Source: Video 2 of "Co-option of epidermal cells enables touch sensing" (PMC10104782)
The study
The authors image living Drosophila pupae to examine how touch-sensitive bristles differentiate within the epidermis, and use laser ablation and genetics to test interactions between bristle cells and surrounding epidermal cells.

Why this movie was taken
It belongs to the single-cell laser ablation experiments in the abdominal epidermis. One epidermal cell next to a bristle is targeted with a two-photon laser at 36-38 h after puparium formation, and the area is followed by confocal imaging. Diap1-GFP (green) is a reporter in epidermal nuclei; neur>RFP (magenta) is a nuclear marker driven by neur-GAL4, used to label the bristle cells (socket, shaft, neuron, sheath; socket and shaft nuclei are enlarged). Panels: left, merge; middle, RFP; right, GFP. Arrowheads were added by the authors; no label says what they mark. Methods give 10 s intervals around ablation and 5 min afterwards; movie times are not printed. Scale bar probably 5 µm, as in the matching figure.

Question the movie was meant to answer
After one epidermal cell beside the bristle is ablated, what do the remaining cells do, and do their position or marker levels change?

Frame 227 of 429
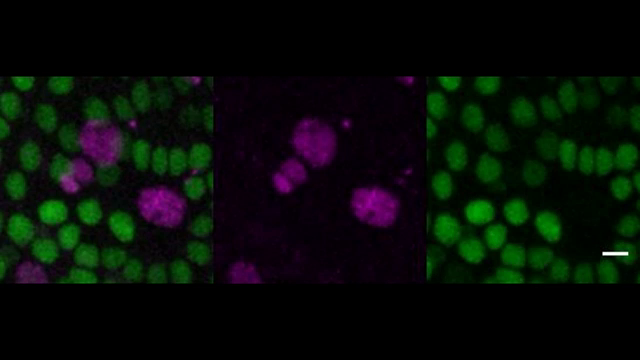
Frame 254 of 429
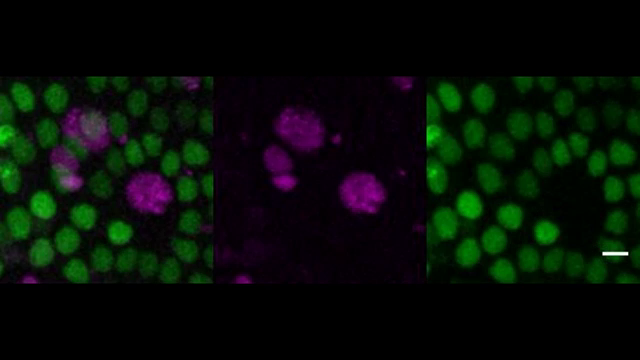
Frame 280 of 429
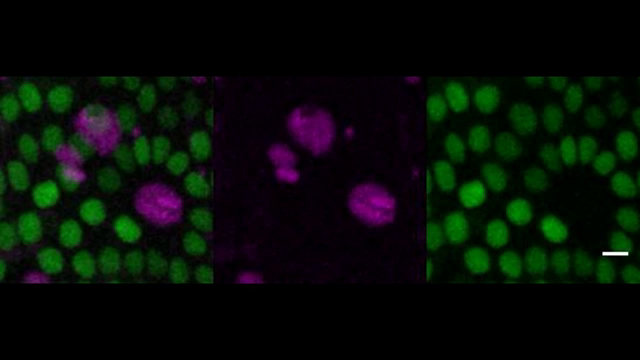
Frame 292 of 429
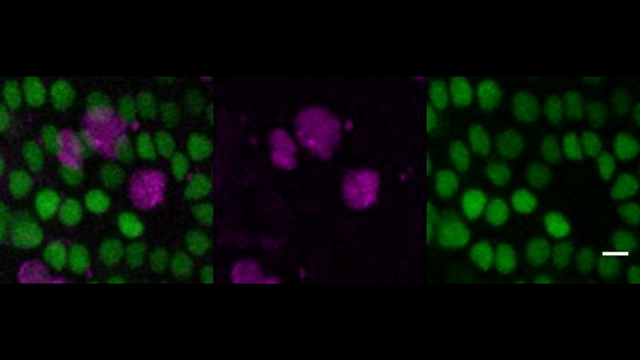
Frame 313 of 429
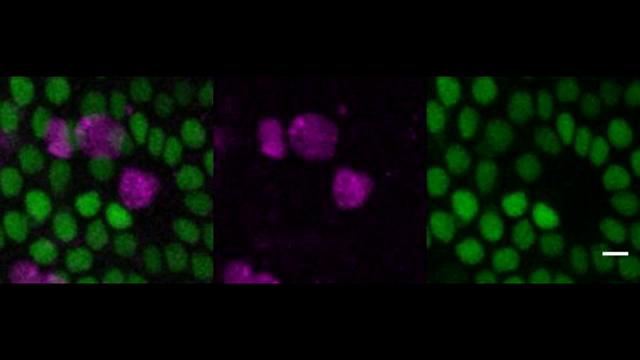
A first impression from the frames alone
Diap1-GFP rises before neur>RFP becomes visible. Seen: Diap1-GFP passes the brightest neighbours by about 254, while RFP is still at background through 316 and appears faintly around 327-334. The companion unablated bristle is noted to show the same order. Inference: commitment may be stepwise, with a Yorkie-responsive or survival programme preceding neur-GAL4 activity. Diap1 blocks caspases (established), so a protective step before adopting a new role is conceivable. GAL4 and RFP build-up delays could by themselves create the lag.

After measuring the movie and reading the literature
Green marker leads red, but paper plots it
In the one ablation movie, the replacement skin cell brightens in its green marker before its red marker appears, but the paper already plots this order in undisturbed cells, and the movies cannot tell a true two-step switch from a slower red reporter.

What cannot be tested comes first: neither movie nor paper measures nascent diap1 or neur transcription, or removes Yorkie or Diap1 from the replacement cell. The cause of the lag is therefore untested.

When the epidermal cell destined to wrap a touch bristle is killed, a neighbour takes the job. In this one replacement cell (1 of 1 movie), Diap1-GFP rises before neur>RFP is visible. GFP goes from 1.34 to 2.58 times the field median and exceeds the brightest nucleus nearby in 21 of 22 images from frame 221 to 298, and 51 of 51 after 230. RFP stays with its neighbours to about 283, is weak and intermittent at 295-316, and is unmistakable from 319. The first reader's order is right and the red start slightly earlier than stated. GFP has no clear flat baseline, so its onset (frames 191-218) is soft.

One unablated cell, in Supplementary Video 1, shows the same order, so injury is not needed for it. Its red channel is clipped at zero early, which exaggerates the lag.

The meaning of the lag is undecided. Diap1-GFP is a direct enhancer fusion, already on; the red marker starts from zero and passes through GAL4, histone-RFP and maturation. Against reporter delay alone, the full red curve prefers a start at image 27 (19-33), later than green (about 9-13), and uncorrected fits of Video 1 also prefer a late start. In favour, restricting the fit to the early rise allows a start at the green onset (best 13, range 3-29), and Video 1 no longer discriminates once clipping is allowed. Published GAL4 labels show maturation delays of tens of minutes, not hours.

The Yorkie and survival idea has no direct support. In normal F-cells both markers need Spitz, EGFR and ERK (25-37 bristles per genotype); whether Yorkie also contributes was not tested. An ordinary epidermal ablation shows no Diap1-GFP change, and the EGFR images start too late to order events.

The source paper plots the order: Fig. 2b, eight unablated bristles, GFP rising from 38 h while RFP is flat to about 40 h. Extended Data Fig. 3b appears to show stills from this experiment, without a curve. What is left is one cell's curve and an open reading of it.

Verdict: confirmed, already plotted, mechanism undetermined. Reporter delay as main cause about 55%; a true transcriptional sequence about 40%, of which a Yorkie-driven survival step about 5%; artefact under 5%.

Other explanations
1. True transcriptional sequence, diap1 enhancer up before neur. For: full-curve fit starts RFP later than GFP (index 27, 19-33); the paper says fate stays replaceable before neur activation. Against: early-rise fits do not separate the onsets in either movie; no nascent-transcript data. About 40%; may add to reporter delay.
2. Yorkie or protective survival step that precedes and enables neur. For: diap1 is a known Yorkie target (abstracts only). Against: untested in movie and paper; the Diap1-GFP rise needs EGFR/ERK, which does not exclude Yorkie acting with it; ordinary epidermal wounds show no Diap1-GFP change (Extended Data Fig. 3a), against a wound response. About 5%, counted within rival 1.
3. Display or focus artefact makes the order. For: RFP dim and patchy at 313-316, clipped in Video 1, repeated frames. Against: GFP rises relative to neighbours, main-movie RFP is not clipped, control nuclei stay near 0, Fig. 2b shows the same order in 8 bristles. Under 5% for the order; the exact lag is not trustworthy.

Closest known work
PMC10104782 (opened), the source paper: same cell type, reporters and order, plotted in 8 unablated bristles. Left as new: only a curve for one replacement cell, and the unproved reading of the lag.
PMC10656463 (opened in passages): a UAS nanobody label was seen 15-31 min earlier than NLS-GFP with the same GAL4; mRFP1 is 90% mature in about 80 min at 32 C. It supports a maturation delay, but in embryos, and does not measure the GAL4 step or reach hours.
Abstracts only, not opened: PMC4789802 (diap1 as a Yorkie target) and PMC6231689 (EGFR couples patterning and survival in embryonic epidermis; no diap1/neur order in the abstract opening).

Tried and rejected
Two scripts failed and were rerun corrected. Sharp GFP onset: not found. Simultaneous start of both reporters: disfavoured by full RFP curves, not distinguished by the early rise. Spurious RFP: control nuclei have medians from about -0.6 to 2.1, mostly under 1.5. Wrong-cell tracking: overlays stay on one nucleus, though jumps of up to about 10 px occur between some images, including one around frame 136-153. Wound-specific effect: not supported, same order in unablated Video 1. Before/after ablation comparison: not used, because identity before ablation is uncertain and acquisition differs. Lag in hours: rejected, since 5 min per image (Methods) gives about 2 h, while the stages in the paper imply about 11-12 min and 4-5 h.

